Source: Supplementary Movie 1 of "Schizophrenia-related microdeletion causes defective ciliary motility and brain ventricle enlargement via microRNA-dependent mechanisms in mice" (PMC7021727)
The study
The authors use mouse models of 22q11-deletion syndrome, including mice with one copy of the microRNA-processing gene Dgcr8, to study the size of the brain ventricles and the working of the motile cilia on the ependymal cells that line them.

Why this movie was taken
It is the wild-type example (label WT) of an ependymal flow assay; a separate movie shows Dgcr8+/- tissue. The lateral wall of the lateral ventricle was dissected from an 8-month-old mouse and pinned as a whole-mount in medium at room temperature. Fluorescent latex beads, 1 µm across, were released over the dorsal surface of the wall with an injector and filmed by fluorescence microscopy (greyscale, single panel). The cilia themselves are not labelled. Coloured traces were added by tracking software: each colour marks an individual bead, and the trace represents its speed and direction. Imaging was at 20 frames per second (0.05 s apart), 300 frames; the printed clock runs from 0 to 14.95 s. Scale bar 100 µm.

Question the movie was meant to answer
Do beads at the surface of the wild-type ventricle wall move, and if so in what direction and how fast?

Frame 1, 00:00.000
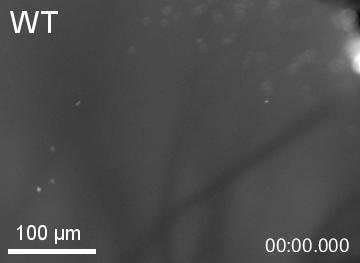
The lateral wall of this ventricle is lined by ependymal cells, an epithelium whose multiciliated cells each carry a tuft of motile cilia. Dynein motors slide the microtubule doublets within each cilium to make it beat. In healthy ependyma, planar polarity aligns the beat within and between cells, so the strokes add up to a directional current in the cerebrospinal fluid just above the surface. Here the wall is opened and pinned, so heart- and secretion-driven flow is gone, and the 1 µm beads report how the remaining fluid moves. Steady, shared bead transport near the tissue would point to coordinated beating, though the push from the injector must be ruled out.

At time zero the beads have only just been sampled, and no tracks exist, so flow cannot yet be judged. A few compact beads lie near the focal plane, while many blurred ones, probably at other depths, cluster on the side nearest a very bright body that may be the injector outlet or a bead clump. Two sharp beads look elongated, which could be motion during the exposure or beads stuck together. The dark branching bands are probably vessels or folds in the wall. The cilia are unlabelled, so their beating can only be inferred.

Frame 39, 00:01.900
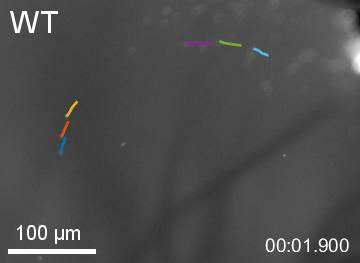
The wall is carrying fluid along a steady, curving route, as expected if neighbouring ependymal cells beat their cilia in a shared direction. Three tracked beads sweep away from the bright body, turn and continue along the tissue, slowing from roughly 135 to 90 µm/s. About a second later three more beads enter almost the same path at a similar initial speed, so the current is stable rather than a passing swirl. Diffusion could not move 1 µm beads this far or so uniformly.

Injector push remains possible, but one untracked bead speeds up from about 65 to 100 µm/s as it moves away from the bright body. A fading jet would not readily do that; local ciliary propulsion would, although a change of depth might too. Another bead, beyond the dark band, moves at only about 40 µm/s, so flow varies with position or height.

The earlier elongated beads were probably motion-blurred, and the blurred cluster stays put, suggesting stuck beads.

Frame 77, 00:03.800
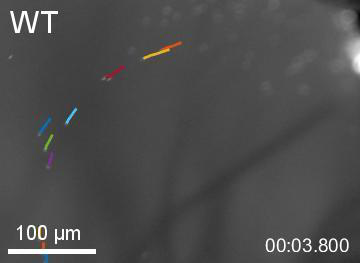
The ependyma sustains a steady main stream, but beads around it now show that the fluid over this wall does not all move together. The second trio follows the first around the turn, slowing from about 145 to 75–85 µm/s, and at the bend it has nearly the speed the first trio had there over a second earlier. The first trio, now farther along, has slowed to about 50–65 µm/s. New beads still enter at about 120–145 µm/s, so the drive is not fading. Two beads that were almost together separate sideways by about 30 µm, so the stream probably fans out, though bead height could contribute.

Three untracked beads take courses of their own. The mid-wall bead, at about 75–85 µm/s, does not join the stream: it cuts obliquely across its path just behind the first trio and blurs, so it probably rides at another height. The slow bead beyond the dark band speeds up from about 60 to 130 µm/s on crossing it and to about 160 past it, blurring on its way out of the field. A third enters well outside the bend, on the side away from the bright body, and moves downstream at about 45–70 µm/s. Outflow from the bright body alone would not readily do all this; locally different ciliary beating could.

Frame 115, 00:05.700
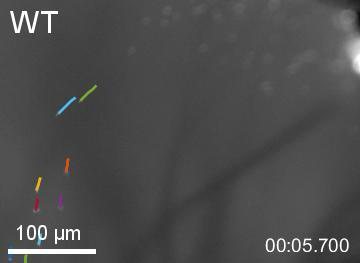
The ependymal wall keeps driving the same curved current, now into its third wave of beads. The newest tracked bead enters near the bright body and holds about 145–150 µm/s for a second, while its distance from that body more than doubles. A viscous outflow from a small nozzle should weaken markedly over that range, so the ciliated cells along the route are probably adding push; a channelled or off-view source remains possible.

Like its predecessors, it slows at the bend, to about 120 µm/s, almost exactly the speed of a bead that passed the same place over a second earlier, so the drive is not fading. A companion just ahead, on the outer side, moves faster there, at about 140 µm/s, perhaps because it rides at another height. Downstream, the second and third groups slow to about 70–85 µm/s, and two neighbouring beads drift from about 13 to 28 µm apart. This supports a fanning stream, although one is blurrier and probably at another depth.

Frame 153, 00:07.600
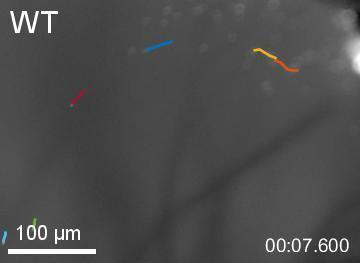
The ependyma is still carrying fluid along the same fixed route, as steady ciliary beating would. A fresh bead leaves the bright-body side, arcs across at about 160 µm/s for nearly a second, then slows to about 110 µm/s at the bend, close to the earlier pair's speed there. The next bead follows nearly the same arc at about 160 µm/s, and two more enter behind it. Beads arrive in irregular batches but move at similar speeds, so the current probably does not depend on pulses of bead release; constant outflow would still fit.

Past the bend, the earlier pair swings from near single file to side by side: their cross-stream spacing grows from about 10 to 30 µm while they slow from about 115 to 70 µm/s. This strengthens the case for fanning. The spacing grows more than speed falls, so fluid may be drawn in from above, as surface cilia could do, but differing bead heights could mimic this.

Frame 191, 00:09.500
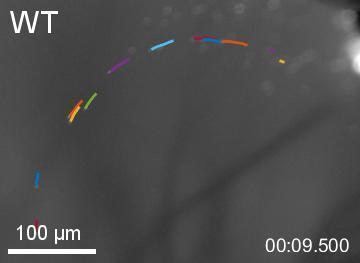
The ependyma is holding the current in the same shape under a much denser supply of beads, as a lasting pattern of aligned ciliary beating would. At least seven more tracked beads join the route, so about a dozen now outline the arc together. Beads near the bright body move at roughly 130–150 µm/s, while those past the bend have slowed to about 60–80 µm/s. Successive beads pass the bend at about 105–115 µm/s, so speed is set by position along the wall, not by elapsed time. Steady outflow from the bead source could still produce this gradient.

One bead closes on the bead ahead from about 24 to 5 µm, more than their shared slowing explains, so neighbouring fluid layers probably move at different speeds, as expected at different heights above the cilia. Evidence for fanning is weaker here: this trio spreads sideways by under 10 µm, and the leading pair follow almost one line downstream.

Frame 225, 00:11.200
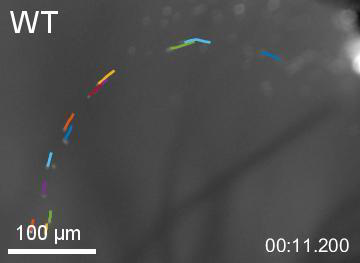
The ependymal wall keeps the stream's speed tied to position, as continuous, aligned ciliary beating would, but fluid at another height now proves to move a different way. A blurred, untracked bead enters at about 9.7 s, passes straight over the crest of the stream at about 10.3 s and heads on toward the mid-wall at 70–80 µm/s, almost at right angles to the tracked beads there. It shifts sideways by only a few micrometres, whereas the stream would have carried it about 30 µm, so it probably rides in a separate layer. Cilia elsewhere on the wall, a return flow or drift of the medium could drive that layer.

In the stream, fresh beads enter at about 130–150 µm/s; one slows from about 130 to 90 µm/s around the bend, and a follower crosses nearly the same stretch over a second later at about 120–125 µm/s, matching it. Constant outflow from the bead source is still not excluded.

The trio past the bend revives the case for fanning: its width grows from about 9 to 20 µm while it slows from about 90 to 70 µm/s, mostly because one bead veers outward. A kinked trace near the bright body is probably a tracking error.

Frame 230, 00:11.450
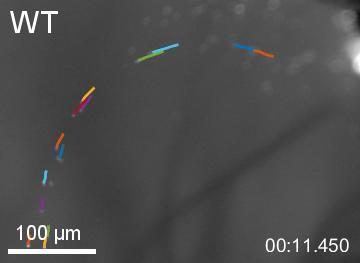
The ependymal wall keeps the same spatial pattern of transport, as steady, aligned ciliary beating would. A pair crosses the crest of the arc at about 150 µm/s while the bead entering nearer the bright body travels at only about 125–130 µm/s. At the same time, the group just past the bend moves at about 110 µm/s, the next pair at 90 and the beads farther along at 70–80. A peak partway along the route is not what a simple jet from the source should give, so it favours local ciliary push, though the entering bead may lie at a different height.

Beads that travel close together keep pace here: the crest pair and the pair below the bend hold nearly constant spacing, so there is little shear or fanning over this quarter-second. The blurred bead that crossed the stream continues straight over the mid-wall at about 75 µm/s, so its separate course was not a brief deflection.

The bent trace at the crest stays fixed in place as its bead moves on, and matches the stream's turn, so it is probably real path curvature.

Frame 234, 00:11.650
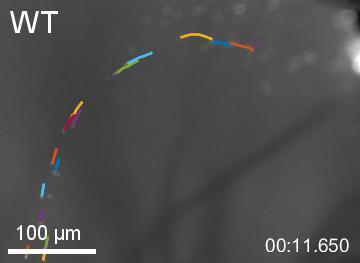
The ependymal wall keeps the same steady current, but neighbouring beads now show how strongly speed can differ at almost the same place, as expected if cilia shear the fluid into faster and slower layers. The entering pair travels at about 130 µm/s. A newly tracked bead just ahead of it, only a few micrometres to the outer side, covers nearly 40 µm in 0.2 s, about 190 µm/s and the fastest so far. It probably rides at another height, since only faint, blurred beads lay there beforehand, though its short track and uneven steps make the speed provisional.

This weakens the earlier argument that the peak at the crest shows local ciliary push: bead height alone could create it.

Elsewhere nothing changes: the crest pair holds about 145–155 µm/s, the trio past the bend about 105, and beads farther along about 65–95, with spacing nearly constant. That stability fits continuous beating, or equally a constant inflow.

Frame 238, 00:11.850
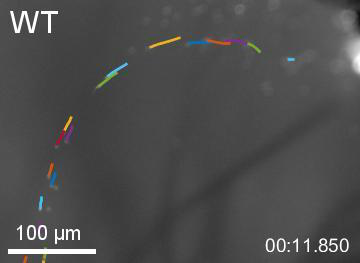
The ependyma still drives a steady, layered current: the very fast bead proves genuine, carrying on over the crest in even steps at about 185–190 µm/s. It travels only about 7 µm outside the course of the pair ahead, which crossed that stretch at about 145–155 µm/s, so layers of fluid probably slide past one another at different heights above the cilia. This settles the doubt about its short track; its height remains a guess.

The pair has slowed to about 130–140 µm/s as it approaches the bend, so the fast bead gains roughly 10 µm on it. The trio eases to about 95 µm/s and the beads farther along to 75–80, the usual downstream decline. More beads join behind at about 130 µm/s.

A blurred bead beside the stream does not move while others pass it. It is probably stuck to the wall, which would place the tracked beads above the tissue, in fluid that cilia or the bead source could both be moving.

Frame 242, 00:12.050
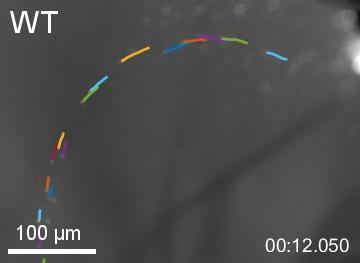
The ependymal current still follows the same course, and its speed depends on place, as a fixed pattern of aligned beating would produce. Upstream the drive is nearly even: the pair nearing the crest, which entered at about 130 µm/s, now travels at about 130–140, and the next beads behind it move at about 135–145. The same beads therefore gain at most a few per cent as they leave the bright body. A simple jet should decay over this distance, so the plateau leaves room for ciliary push along the route, but it is not clear acceleration, and a change of height could also hide a decline.

The fast bead eases only to about 175–180 µm/s and gains another 11 µm or so on the pair ahead, now at about 115–120 in the bend. It still outpaces that pair where they covered the same stretch, so layered flow persists. In the trio, one bead moves at about 110 µm/s against 90 for its neighbours and closes on the leader by a few micrometres, suggesting milder shear. Farther along, beads hold about 70–80.

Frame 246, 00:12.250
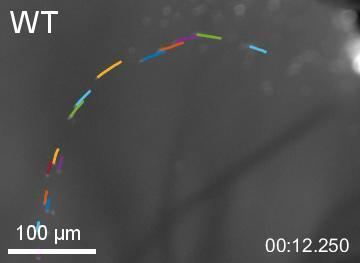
The ependymal current now slows its fast layer at the bend too, so the slowdown there probably belongs to the place rather than to the height at which a bead rides. The fast bead drops from about 180 to 160 µm/s as it enters the bend, where the pair ahead had travelled at roughly 115–140. It still gains about 6 µm on that pair, now steady near 115–120, so layered flow persists. Weaker ciliary push or a spreading stream could slow both layers.

Behind it, two beads past the crest travel at about 135–140 µm/s, while those at the crest hold about 145–150. One of these has risen from about 135 µm/s since it entered, as ciliary push would do. The newest entrant, however, averages only about 100–110, slower than the roughly 130 at which earlier beads entered; it may be in slower fluid at another height, so the boost is not shown by every bead.

The trio now moves together at about 85–90 µm/s, so its internal speed difference was brief.

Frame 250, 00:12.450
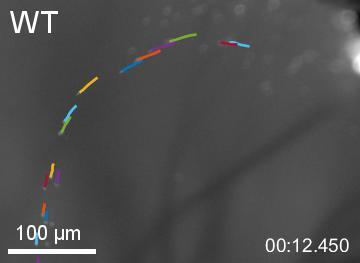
The ependymal current now slows its faster and slower layers by a similar fraction at the bend, strengthening the view that this slowdown belongs to the place. The fast bead falls to about 145 µm/s, roughly a quarter below its speed at the crest, much as the pair ahead fell from about 150 to its present 110. It still gains about 5 µm on them, so the layers keep their difference while sharing whatever weakens the drive.

Past the bend, the trio eases to about 80 µm/s without widening, so sideways fanning does not explain this slowing; weaker ciliary push or a thickening stream might.

Upstream, the slow entrant moves at about 100–115 µm/s, and a newly tracked bead just ahead at roughly 120–140, while beads at the crest still travel at about 145–150. This fits mild acceleration toward the crest, by ciliary push or changing bead height, but the overlapping traces make the entrant's speed uncertain.

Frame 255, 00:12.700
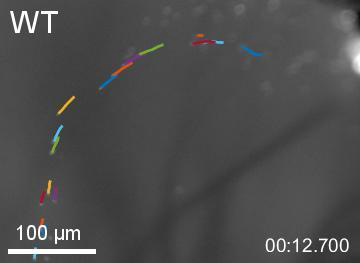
The ependymal current narrows the gap between its layers past the bend. The fast bead slows to about 125 µm/s, a third below its crest speed, and comes close to the roughly 110 µm/s of the pair ahead when they covered nearly the same stretch. The pair now moves at about 100 µm/s, so the catching up is almost over. This qualifies my last note: the two layers do not lose quite the same fraction. The fast bead has probably drifted toward the others' height, or the ciliary drive is weaker and shears the fluid less here.

Four beads now enter the bend in line, the leaders at about 125–130 µm/s and the last still near 145, so they bunch as each reaches slower fluid. The trio eases to about 75 without spreading.

Upstream, the entrant recovers further, to about 120 µm/s, matching its neighbour. This supports acceleration toward the crest, by ciliary push or a height change. The next entrant's kinked trace is too unreliable to add evidence.

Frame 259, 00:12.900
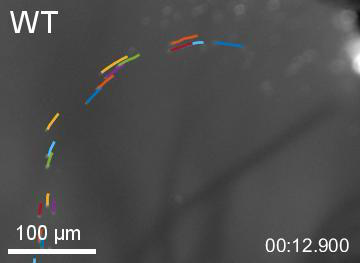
The ependymal current keeps its fast layer supplied: a second fast bead now runs along the outer side of the four-bead line in the bend. It moves at about 180 µm/s in fairly even steps, against 120–135 for beads only 5–6 µm away. A faint bead was already there before tracking began, so a false track is unlikely. Fluid layers at different heights above the cilia probably slide past one another here, and the effect is not peculiar to one bead.

The first fast bead slows to about 110 µm/s while the pair ahead falls to about 85. It passes roughly 12 µm outside the pair's route, compared with 7 at the crest, so streamlines may diverge modestly here. The trio stays together at about 70.

The entrant with the kinked trace now moves evenly at about 155 µm/s, faster than some beads ahead at the crest. This weakens the case for ciliary acceleration along the route; inflow from the bead source still fits.

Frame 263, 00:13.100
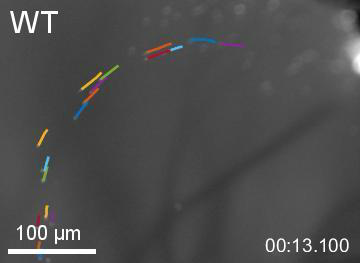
The ependymal current now slows the second fast bead in the bend, much as it did the first. It falls from about 180 to 150–155 µm/s, between the first fast bead's 160 and 145 there. Two beads repeating one another's slowdown suggests a lasting feature of the flow, such as weaker ciliary push or a deepening stream, rather than chance drift in height.

The bead still passes its nearest neighbour, gaining about 6–7 µm while the line moves at roughly 110–130 µm/s, so the layers keep sliding past one another. Their sideways gap widens by about 3 µm, modestly supporting diverging streamlines. Farther on, the first fast bead holds about 105 µm/s against 85–90 for the pair ahead, so calling the catching up almost over was premature.

Away from the stream, the bead that crossed it earlier reaches the dark band. It has sharpened and slowed from about 75 to 45 µm/s, whereas a bead crossing the band at 3.3 s blurred as it sped up to about 130. Speed here therefore seems to change with height, though the flow could have changed in between. Entrants travel at about 125–145 µm/s: the supply is steady, but cilia and bead-source inflow remain indistinguishable.

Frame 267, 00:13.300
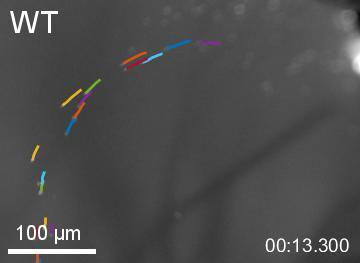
The ependymal current now turns its slower fluid more tightly than its faster fluid, so streamlines diverge past the bend. The second fast bead, easing to about 145 µm/s, runs almost straight on while the four-bead line curves inward at about 95–120. Their separation grows from roughly 12 to 18 µm, and the fast bead draws level with the second bead in the line. The first fast bead repeats this farther along, now about 17 µm outside the pair's route. At this scale viscosity overwhelms momentum, so the beads cannot overshoot; the fluid itself must take different courses. Cilia pointing in slightly different directions along the wall, or layers at different heights, could cause that. This makes my case for fanning stronger than "modest".

Slowing continues downstream, to about 90 µm/s for the first fast bead and 70–75 for the pair. Beads leaving the crest hold about 135–150, but the last entrant moves at only 125, so the source of the push remains unresolved.

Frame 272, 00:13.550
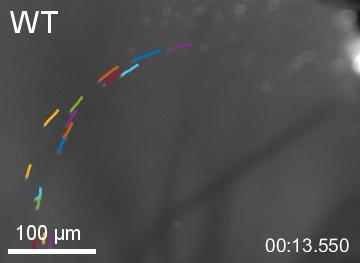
The ependymal current again sets speed by place: the second fast bead slows from about 145 to 120 µm/s past the bend, close to what the first fast bead did there. It still leads the four-bead line, which moves at about 95–105, but it stays level with the second bead because its extra speed now carries it sideways. Their separation widens from about 18 to 22 µm, which supports diverging streamlines, probably at different heights or over differently angled cilia. Farther along, the first fast bead slows to about 85 µm/s and its offset hardly grows, so the divergence is concentrated at the bend.

Upstream, the last entrant speeds up from about 125 to 140 µm/s as it leaves the bright body. Ciliary push would do this, though so would a change of height. No tracked bead follows it, yet those ahead keep their usual speeds, so bead supply does not pace the flow; bead-free outflow remains possible. The sharp kink in the downstream pair is probably a tracking swap.

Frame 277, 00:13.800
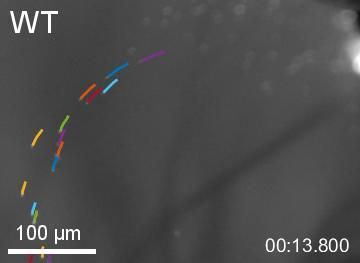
The ependymal current now turns its outer layer too: the second fast bead, which had run almost straight on, curves to follow the line beside it. Its separation from that line grows only slightly, to about 25 µm, so streamlines diverge mainly at the bend, as the first fast bead suggested. It slows to about 107 µm/s but still edges a few micrometres past the line's second bead, as the line moves at about 90–105. The first fast bead eases to about 80 and the pair to 65–70, the usual decline.

Entering the bend, another bead holds about 140 µm/s roughly 8–10 µm outside one that moves at about 112. Beads on the outer side have now repeatedly been faster, so speed may vary across the stream as well as with height; cilia beneath the outer route could push harder, or a broader inflow could peak there.

The last entrant keeps about 145 µm/s at the crest with no tracked bead behind it, so transport continues, its source still unresolved.

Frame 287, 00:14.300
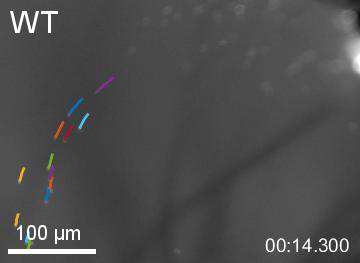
The ependymal current is now moving its fast and slow fluid at nearly the same speed past the bend, so the speed difference belongs mainly to the crest and bend. The second fast bead averages about 88 µm/s, against roughly 72–89 in the line beside it. Ciliary drive may be more even here, or the beads may now ride at similar heights.

Their separation still grows by about 6 µm, so I was wrong to confine the divergence so closely to the bend. The pattern also recurs upstream: an outer bead at about 122 µm/s gains on an inner one at about 99, while their sideways gap roughly doubles to 19 µm. A lasting spread of streamlines is more likely than chance drift in height, and differently angled ciliary beating could produce it.

A second blurred bead now crosses the crest at about 70–75 µm/s, on nearly the same straight course as the one about 3.5 s before. Two beads repeating it suggests a steady layer moving across the stream, probably at another height, whatever drives it.

The last entrant, with no tracked follower, reaches the bend at about 120–125 µm/s, as its predecessors did. The current therefore persists, but bead-free outflow remains possible.

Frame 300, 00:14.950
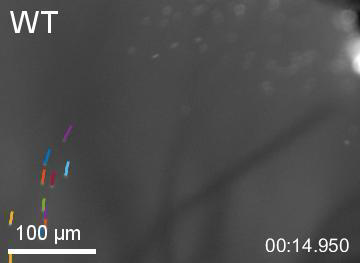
The ependymal wall ends the recording with its current intact: untracked beads are still entering the crest, the leading one at about 120–130 µm/s. I was therefore wrong to suggest that fluid behind the last tracked bead might be bead-free, and continued flow there no longer shows independence from bead supply.

Past the bend, streamlines keep diverging: the outer bead averages about 98 µm/s against 86 for its inner neighbour, and their sideways gap grows from about 18 to 27 µm. The second fast bead also edges outward, now at nearly the speed of the line (about 74 µm/s). The last entrant slows from about 110 to 90 µm/s, as its predecessors did.

The second crossing bead carries on over the mid-wall at about 70 µm/s, and beyond the dark band one bead drifts on a different heading at about 30 µm/s. Over 15 seconds, tracked wild-type beads thus follow one stable curved route, from about 120–190 µm/s upstream to 65–90 downstream, while a few untracked beads take other courses. Aligned ciliary beating probably drives the main stream, but without ciliary imaging or a cilia-arrested control, outflow from the injector remains possible.

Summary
Multiciliated ependymal cells line this wall. From other work, dynein-driven cilia whose beat is aligned by planar polarity move cerebrospinal fluid over the surface; here the cilia are unseen and the beads report the fluid. By 1.9 s beads were already leaving the bright body, probably the injector outlet or a bead clump, and following a curved route, and successive batches took the same route to the end. By 9.5 s about a dozen tracks outlined it together. Speed depended on place more than time: nearly level at 120–155 µm/s before the bend, 65–90 past it. Two beads on the outer side ran faster, at about 160–190 µm/s (11.65–12.05 and 12.9 s), then slowed at the bend, and from 13.3 s they and other outer beads spread away from their inner neighbours. A few untracked beads moved differently: one cut across the downstream path (about 3 s), and two crossed the crest almost at right angles (10.3 and about 14 s). Coordinated beating would sustain the main stream, but steady outflow from the bead source could contribute.

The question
Yes: tracked beads over the wild-type wall move together, away from the bright body, then turn through roughly a right angle and continue along the wall. Speeds run from about 120–190 µm/s upstream to 65–90 µm/s downstream. The frames at 9.5, 12.05 and 13.1 s show this best, and 14.95 s shows it persisting. The movie answers movement, direction within the field and speed clearly. It answers only partly as a test of ciliary function: anatomical direction is not marked, bead height above the cilia is unknown, and no control separates ciliary drive from injector outflow. In the companion Dgcr8+/- movie, beads also arc away from a bright body, at about 55–75 µm/s, roughly half the wild-type upstream speed; one movie of each cannot show whether cilia or outflow make the difference.

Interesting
1. Fluid moves in different directions over the same place. At 10.3 s a blurred bead passed straight over the crest at 70–80 µm/s while tracked beads streamed across its path at 130–150, and a second repeated this about 3.5 s later. Separate layers at different heights are likely; their drive is unknown. In other explants, ependymal domains generate local flows that turn off the main stream [PMC11870595]. Three-dimensional bead tracking with labelled cilia would test this.

2. Outer beads at 160–190 µm/s passed others 5–7 µm away moving at 120–150, and the stream slows and diverges around the bend, repeatedly. Shear with height, or cilia beating harder or at other angles, could explain it; an outflow may also spread. I am confident of the slowing, moderately of the divergence. Map basal-body orientation and beat frequency along the route, then move the injector and arrest the cilia.

3. Near the dark band, one bead sped up from about 60 to 160 µm/s while blurring (by 3.8 s), and another slowed from about 75 to 45 while sharpening (13.1 s). Fluid in the focal plane may be slower there than fluid at another height. Confidence is low, with two beads; seed beads evenly on both sides and step the focus.

